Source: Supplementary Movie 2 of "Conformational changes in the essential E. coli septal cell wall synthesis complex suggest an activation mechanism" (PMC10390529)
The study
The authors combine structure prediction, molecular dynamics simulation, mutagenesis and single-molecule tracking to study FtsW and FtsI, the enzymes that build the new cell wall at the division site of E. coli, and their partner proteins FtsQ, FtsL, FtsB and FtsN.

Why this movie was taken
It is one of two example recordings of FtsB in living cells. FtsB is fused to HaloTag and sparsely labelled with the dye JF646, so that single molecules can be seen as spots of fluorescence (shown in grey). Cells are on an agarose pad of minimal M9(-) glucose medium; no drug is mentioned for this movie. Epifluorescence, single panel, 500 ms exposure, one frame per second; the printed clock runs from 0 to 298 s. The yellow outline is not explained but presumably marks the cell; the yellow bar at lower right is presumably the 0.5 µm scale bar.

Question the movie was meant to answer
How does a single FtsB molecule behave over time in a cell, and where in the cell is it?

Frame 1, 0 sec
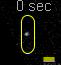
FtsB is a small inner-membrane protein of the E. coli divisome, with one transmembrane helix and a periplasmic coiled coil that pairs with FtsL and binds FtsQ. From other work, FtsQLB helps bring the septal wall synthase, the glycosyltransferase FtsW with the transpeptidase FtsI, to midcell and holds it in a state that FtsN can help switch on. FtsW and FtsI molecules are known to move around the division site in two ways: faster, driven by treadmilling FtsZ polymers and inactive in synthesis, or more slowly, linked to active synthesis. Tracking FtsB can test whether it stays with the synthase and shares either motion, or sits still or diffuses.

Because labelling is sparse, the JF646 spot probably reports one FtsB-HaloTag among many unlabelled copies. Here the molecule lies almost exactly halfway between the poles, slightly to one side of the long axis, where a division ring would be expected. It forms a compact spot despite the 500 ms exposure, whereas a freely diffusing membrane protein would smear, so FtsB is probably already held in a divisome complex. No septum or FtsZ is visible to confirm this, and one frame cannot tell whether the molecule is stationary or moving slowly around the circumference.

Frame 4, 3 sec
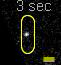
FtsB stays tethered at midcell over these three seconds. The molecule keeps its place halfway between the poles and slightly off the long axis, shifting by no more than roughly 20 nm with no consistent direction, which is within frame-to-frame jitter. A free inner-membrane protein would typically wander several hundred nanometres in this time, so the persistence strengthens the case that FtsB is bound in a larger assembly, probably with FtsL and FtsQ at the divisome.

The stillness also argues against the fast, FtsZ-driven motion for now: at the roughly 30 nm/s reported for that population, FtsB should have moved about 90 nm around the circumference, and this close to the cell axis most of that would be visible. The slower synthesis-linked motion, around 8 nm/s, would give only about 25 nm, so slow movement and true immobility remain indistinguishable. The slightly brighter spot need not mean that a second labelled FtsB has joined, since single-dye signal and display contrast fluctuate.

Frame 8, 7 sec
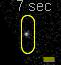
FtsB remains held at the same place at midcell, now for seven seconds in all. Between 3 and 7 s the molecule's net shift is roughly 10 nm or less, well inside the localisation jitter, and the spot's brief changes in shape and brightness around 5 and 6 s reverse by 7 s, so they are probably photon noise or dye flicker rather than a step or an unbinding event.

The longer wait makes the comparison sharper. FtsZ-driven movement at about 30 nm/s would have carried FtsB some 120 nm in this interval, which is clearly not seen. Slow, synthesis-linked movement at about 8 nm/s would have added only about 30 nm, but about 55 nm since the start, so the evidence begins to lean toward a stationary complex. A slower or intermittent mover is still possible. Immobility alone does not say what anchors FtsB, or whether its synthase partners are attached and inactive.

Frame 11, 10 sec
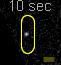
FtsB stays bound at midcell for a further three seconds without a detectable step: the molecule's position at 10 s is within about 10 nm of that at 7 s. The spot is slightly broader at 9 s and compact again at 10 s, so this is probably noise or slight defocus rather than FtsB briefly coming loose.

The case against steady, synthesis-linked motion is now stronger. At about 8 nm/s FtsB would have travelled roughly 80 nm around the circumference since the start, mostly visible this near the cell axis, yet its net displacement is at most a few tens of nanometres. FtsB is therefore probably in a stationary state. Other tracking work finds stationary FtsW and FtsI too, so their complex could be paused here, perhaps held by the cell wall or other divisome proteins, but the movie cannot show which. Ten seconds is short, and a later switch to movement remains possible.

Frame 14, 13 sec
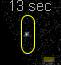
FtsB is still held at midcell, with no lasting displacement: at 13 s the molecule lies within about 10-15 nm of its position at 10 s, which is inside the localisation jitter. Its signal spreads across the cell's short axis at 11-12 s, the direction in which movement around the division ring would appear. The centre then returns to the same place, so this is more likely photon noise or small local wobble than the start of a directed run.

At about 8 nm/s, a synthesis-linked FtsB would by now have covered roughly 100 nm since the start, so a stationary state remains the best reading. The dimmer, ragged spot at 13 s probably reflects dye fluctuation. The molecule has neither bleached nor left, so its attachment has lasted at least 13 s, and how long it really stays bound is still open.

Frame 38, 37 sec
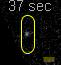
FtsB remains held at essentially the same midcell site, now for 37 s. Averaged over several seconds, the molecule ends only about 10 nm nearer the long axis than at 13 s, a drift of roughly 0.5 nm/s that is barely larger than its jitter, so it is at most creeping.

The long wait is the strongest evidence so far against steady synthesis-linked motion. At about 8 nm/s, FtsB would have travelled some 190 nm around the ring in these 24 s and nearly 300 nm since the start, which would be obvious this near the cell axis. From other work, stationary FtsZ subunits and FtsW molecules at the division site last about 12-19 s on average (PMC9525312). One FtsZ subunit is therefore an unlikely tether, though a single long event cannot rule it out; attachment to other divisome proteins or the cell wall is more likely. The signal brightens at 21 s, then has a lower, slightly broader peak by 33-37 s. Little of its total light is lost, so slight defocus is likelier than release.

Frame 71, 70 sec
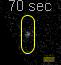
FtsB is no longer still: it has begun to move slowly around the division ring while staying bound there. Averaged over several seconds, the molecule lies about 40-55 nm to one side of the long axis at 37 s, 35-45 nm at 50 s, 20-35 nm at 60 s, and reaches the axis by 70 s. The shift always goes the same way, across the cell, with no matching movement toward a pole, and at about 45 nm it clearly exceeds the roughly 10 nm frame-to-frame scatter.

The movement speeds up, from about 1 nm/s until 60 s to roughly 4 nm/s in the last ten seconds. That is far below the FtsZ-driven speed of about 30 nm/s and closer to the 8-9 nm/s of active synthase, so FtsB may be entering a slow, synthesis-linked run. A small sideways shift of the whole cell would look the same, because the outline is fixed and nothing else marks the cell. The spot also broadens in both directions while its total light holds, which suggests defocus or a change in the molecule's depth rather than unbinding.

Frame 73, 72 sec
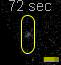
FtsB stays bound at midcell and appears to be crossing the long axis. The molecule's centre moves roughly 10-20 nm in these two seconds, which alone is no more than localisation error, but it goes the same way as the drift of the previous ten seconds. Taken together, 60-72 s gives a steady shift of about 4 nm/s across the cell, as travel around the division ring would.

A sustained FtsZ-driven run would have carried FtsB some 60 nm in two seconds and is excluded. Synthesis-linked movement at about 8 nm/s would give about 16 nm, which fits these two seconds, although the longer average is slower. The dimmer, broader spot at 72 s has not lost much total light, so its light is spread out by defocus or a change in depth rather than the dye failing. A departing molecule would smear along the membrane or vanish, and neither is seen.

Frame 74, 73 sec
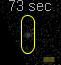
FtsB shows no resolvable movement in this one second and still appears bound at midcell. The centre of its broad signal lies roughly 15-20 nm from its 72 s position, mostly along the cell's long axis, whereas travel around the division ring would run across it. With so few photons, this is better read as localisation error than as a step. The molecule is still within a few tens of nanometres of the midpoint between the poles.

One second cannot separate the motion classes: even an FtsZ-driven molecule would cover only about 30 nm, and the slow drift of the preceding seconds would add about 4 nm. The useful point is that FtsB has neither left the division site nor gone dark. Its faint look comes mainly from light spread over a wider spot, so it should not be taken as the start of unbinding or bleaching.

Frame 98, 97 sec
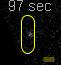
FtsB moves steadily around the division site while staying bound there. Averaged over several seconds, the molecule is about 10-20 nm past the long axis at 73 s, 35-55 nm at 81 s, 60-75 nm at 85 s and 90-115 nm at 97 s, on the side opposite its starting place. It stays midway between the poles throughout, as expected for travel around the ring.

The pace is about 3-4 nm/s and continues the shift that began near 60 s, so FtsB has made one slow run of roughly 115-160 nm in about 37 s. The intermediate positions argue against a sudden hop between anchoring sites and against replacement by a second labelled FtsB bound elsewhere. FtsZ-driven motion at about 30 nm/s would have covered some 700 nm. The run is nearer the 8-9 nm/s of FtsWI engaged in synthesis (PMC9525312), though slower, so FtsB is probably travelling with a slow or intermittently active synthase complex. The synthase is not labelled, and a sideways shift of the whole cell remains an alternative.

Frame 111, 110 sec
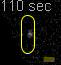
FtsB's slow run comes to an end. Averaged over several seconds, the molecule moves only about 20 nm farther out in these 13 s, to roughly 110-135 nm from the long axis, most of it early on, and its scatter hides any remaining drift. It stays midway between the poles.

A complex still moving at 3-4 nm/s would have gained 40-50 nm, and one at 8 nm/s about 100 nm. The simplest reading is that the complex has slowed or paused, as if synthesis were interrupted or FtsB re-anchored in the divisome. There is a geometric alternative. Movement around a ring looks slower as the molecule nears the side of the ring, because it then travels toward or away from the viewer. The drawn cell edge is still well over 100 nm away, so this would need a division ring much narrower than the cell, as in a constricting septum, and none is visible here.

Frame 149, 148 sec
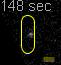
FtsB stays bound at its new place on the division ring for the whole interval, making a pause of about 45 s since the run ended. From 110 to 148 s the molecule lies roughly 110-140 nm to the same side of the long axis and midway between the poles, with a net drift of about 10 nm or less.

A synthase moving at about 8 nm/s would have covered some 300 nm in these 38 s, carrying FtsB either to the cell edge or back across the axis, and neither is seen. Slower travel around the side of a narrow ring would be hard to see, but a true pause is the simpler reading. From other work, FtsN at the septum also alternates between slow runs and stationary phases lasting about 27 s on average (PMC9525312).

The signal loses about half its light from 135 to 139 s, then is bright at the same site by 141-142 s. That fits reversible dye blinking better than FtsB unbinding, although another labelled FtsB binding there cannot be excluded. Whether FtsW and FtsI share this pause remains unseen.

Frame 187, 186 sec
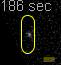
FtsB ends its long pause and starts to move again, this time back toward the long axis. The molecule holds about 110-140 nm to one side until roughly 160 s, with at most a slight inward drift to about 170 s. It then shifts inward to roughly 65-90 nm by 186 s, still midway between the poles. Over the last 13 s this amounts to about 40-60 nm at 3-5 nm/s, well beyond frame-to-frame scatter.

The pace resembles the earlier outward run and is again nearer synthesis-linked motion than FtsZ-driven motion, which would have covered some 400 nm. The direction allows two readings. FtsB may have reversed and be retracing its path, which would need a complex that turns round or a second one moving the other way. Or it may have rounded the side of a narrow ring and now be moving along the opposite face, which looks like a return when seen from one side. A sideways shift of the whole cell could also contribute.

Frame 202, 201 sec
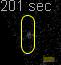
FtsB keeps moving slowly across the cell toward the long axis. Averaged over several seconds, the molecule goes from roughly 65-90 nm off the axis at 186 s to 40-50 nm at 201 s, at about 2.5-4 nm/s, while remaining midway between the poles. Single frames jump in and out along the way, but these reversals are no larger than the 10-20 nm scatter of so faint a spot.

The movement that began around 170 s has therefore continued as a slow run. FtsZ-driven travel would have covered some 450 nm and is excluded; synthesis-linked travel at the full 8 nm/s would have covered about 120 nm and carried FtsB past the axis. A slow or intermittently active synthase complex fits better, with FtsB either retracing its route or crossing the opposite face of the ring. The spot has broadened without losing much total light, which suggests a change of focus or depth rather than release.

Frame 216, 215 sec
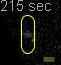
FtsB continues its slow travel and arrives close to the long axis. Averaged over several seconds, the molecule moves from about 40-50 nm off the axis at 201 s to 5-15 nm by 215 s, at roughly 3-4 nm/s. Its apparent in-and-out movements are within localisation error.

Since about 173 s, FtsB has moved some 90-120 nm toward the axis at an average of 2-3 nm/s, always in the same direction. This makes a second slow run, similar in speed to the first, and argues against a complex simply wobbling about a loose anchor. It is slower than the 8-9 nm/s average of active synthase, so brief pauses within the run are possible but not resolved.

At 215 s the spot is ragged and hard to place. Its total light has not dropped, so the light is spread by defocus or depth rather than lost through bleaching or release.

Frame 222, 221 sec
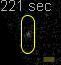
FtsB is still bound at the division site and has reached the long axis, where its second slow run appears to be ending. The recognisable spot at midcell confirms that the ragged signal at 215 s was neither bleaching nor release.

From 216 to 219 s the molecule falls mostly 5-40 nm toward its original side of the axis, and at 220-221 s about 20 nm on the other side. These jumps are comparable to the frame-to-frame scatter of so faint and broad a spot, so they are better read as noise around the axis than as a hop. The average lies within about 20 nm of the axis and midway between the poles. Six seconds at 3 nm/s would add under 20 nm, so whether FtsB has stopped or is still creeping across the axis cannot be told from this interval alone.

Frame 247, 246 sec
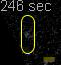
FtsB has stopped travelling and stays bound at midcell near the long axis. From 221 to 246 s the molecule's averaged position remains within about 30 nm of the axis, perhaps slightly toward its original side, and midway between the poles. Single frames scatter by some 20-30 nm around this, including a brighter, better defined spot at 234 s.

Continuing at 2-3 nm/s would have carried FtsB some 50-75 nm farther across the cell, and synthesis-linked motion at 8 nm/s about 200 nm; neither is seen. Movement around the ring is most visible at the axis, so this halt is unlikely to be an effect of viewing angle. The complex has probably paused again, perhaps held by the cell wall or other divisome proteins. The recurring spot confirms that the label has not permanently bleached, though replacement by another labelled FtsB remains possible.

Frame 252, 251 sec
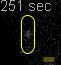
FtsB stays bound at midcell, still paused close to the long axis. Frame by frame the molecule appears to jump by up to about 35 nm across the cell, but its averaged position does not change over these five seconds and stays within about 30 nm of the axis. It remains within a few tens of nanometres of the midpoint between the poles.

A sustained FtsZ-driven run at about 30 nm/s would have carried FtsB some 150 nm in one direction, which is not seen. Synthesis-linked motion would give only about 40 nm, too little to separate from this scatter on its own. Localisation noise is likelier than re-anchoring. The persistent, broad signal shows neither bleaching nor release.

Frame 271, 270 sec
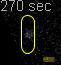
FtsB stays bound at midcell and makes no run around the division ring over these 19 s. The averaged centre of the molecule's signal remains within roughly 20-30 nm of the long axis and midway between the poles, with no trend beyond localisation error.

Synthesis-linked motion at about 8 nm/s would have covered some 150 nm, and a run like FtsB's earlier ones about 40-75 nm; both would be visible this near the axis. FtsB has therefore been nearly stationary since about 218 s, a pause of some 50 s. That fits a complex anchored in the divisome between runs, although replacement by another labelled FtsB cannot be excluded.

The spot is now nearly twice as wide as at the start in both directions, while its total light is close to the earlier level. Local movement around the ring would broaden it only across the cell, so defocus or a deeper position is likelier than wobble, bleaching or release.

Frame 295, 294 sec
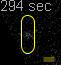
FtsB remains held at midcell and makes no run around the division ring in these 24 s. The averaged position of the molecule stays within about 25 nm of the long axis, with frame-to-frame scatter of similar size and no trend. The spot is still present at midcell through 282 and 286 s, so FtsB had not been lost or bleached at 270 s, and the ragged signal at 294 s is too weak to suggest a new step.

Synthesis-linked motion at about 8 nm/s would have covered some 190 nm, and FtsB's own earlier runs would have covered 50-100 nm. The pause that began near 218 s has now lasted about 75 s. If one molecule was followed throughout, FtsB has stayed at the division site for nearly five minutes, alternating between long pauses and two slow runs across the cell. That fits a long-lived divisome complex engaged in slow movement only part of the time. Replacement by other labelled FtsB molecules during dim periods remains possible, and the state of FtsWI is unseen.

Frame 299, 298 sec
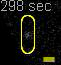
FtsB is still bound at midcell when the recording ends, with no new step. From 294 to 298 s the molecule's broad signal stays within roughly 50 nm of the long axis in single frames, averages to within about 20 nm of it, and remains close to the midpoint between the poles. An FtsZ-driven run would have covered about 120 nm, so that is excluded here. Synthesis-linked motion would give only about 30 nm, too little to test over 4 s.

The signal persists at 298 s, so the ragged spot at 294 s was not the start of bleaching or release. If one molecule was followed throughout, its 298 s at the division site is only a minimum residence time. The whole record fits FtsB in a long-lived divisome complex that pauses for a minute or so and moves slowly, at about 2-4 nm/s, between pauses. It is one cell, however, and neither exchange with another labelled FtsB nor a sideways shift of the cell can be excluded.

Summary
FtsB is a divisome membrane protein; from other work, it joins FtsQ and FtsL to regulate the septal synthase FtsWI, which can be inactive and FtsZ-driven (about 30 nm/s), active and slower (about 8-9 nm/s), or stationary (PMC9525312). In this cell FtsB stayed at midcell throughout and alternated between pauses and slow runs across the cell.
- 0 to about 30 s: FtsB held one site roughly 50-60 nm from the long axis, then crept inward at about 1 nm/s until 60 s.
- About 60-100 s: it ran steadily across the axis to the opposite side, about 115-160 nm at 3-4 nm/s, without an abrupt jump.
- About 105-165 s: it paused roughly 110-140 nm out on that side.
- About 170-218 s: it moved back to the axis at about 2-3 nm/s.
- About 218-298 s: it paused near the axis.

This probably reflects a long-lived divisome assembly that moves slowly only part of the time. The spot's peak fades mainly because its light spreads over a wider area, as with defocus or greater depth; total light changes little. The clear exception is 135-139 s, when about half the light is lost and recovers, which favours blinking but allows replacement by another labelled FtsB.

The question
The movie answers partly. Location is clear for this spot: FtsB remains within a few tens of nanometres of the midpoint between the poles from start to end. Its motion is mixed: three long pauses separated by two slow, directed displacements across the cell, as expected for travel around the division ring. No FtsZ-driven run is seen. The measured 2-4 nm/s is nearer the synthesis-linked speed, though below it. Projection shortens circumferential movement, and the drawn scale is uncertain: the in-focus spot measures clearly narrower than in the companion FtsB movie, each by its own scale bar, so true distances and speeds may be larger. One spot cannot establish how FtsB usually behaves, molecular identity through dim periods, or synthase activity. Nothing in the view marks the cell independently, so a slow sideways shift of the cell could mimic part of the motion.

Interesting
1. *Slow, steady runs.* FtsB may travel with FtsWI, and probably FtsN, during septal synthesis. Confidence is moderate to low, because the speed is low and the synthase unlabelled. Tracking FtsB with a fiducial, while inhibiting FtsI or slowing FtsZ treadmilling with a GTPase mutant, would show which process drives it.

2. *Out and back, or around?* FtsB may have reversed, or passed around the side of a narrow, constricted ring and returned along the opposite face. The broader spot late in the movie would suit a deeper position but also simple focus drift. Confidence is low. Three-dimensional tracking with a septum marker would distinguish these.

3. *Long pauses and long residence.* Pauses of about a minute exceed the average 12-19 s lifetime of stationary FtsW and FtsZ and the 27 s of stationary FtsN (PMC9525312), suggesting a stable anchor rather than one FtsZ subunit. Confidence is moderate, conditional on one molecule being followed. Two-colour tracking with FtsW or FtsI, and FtsQ-binding mutants, would test identity, partners and tether.

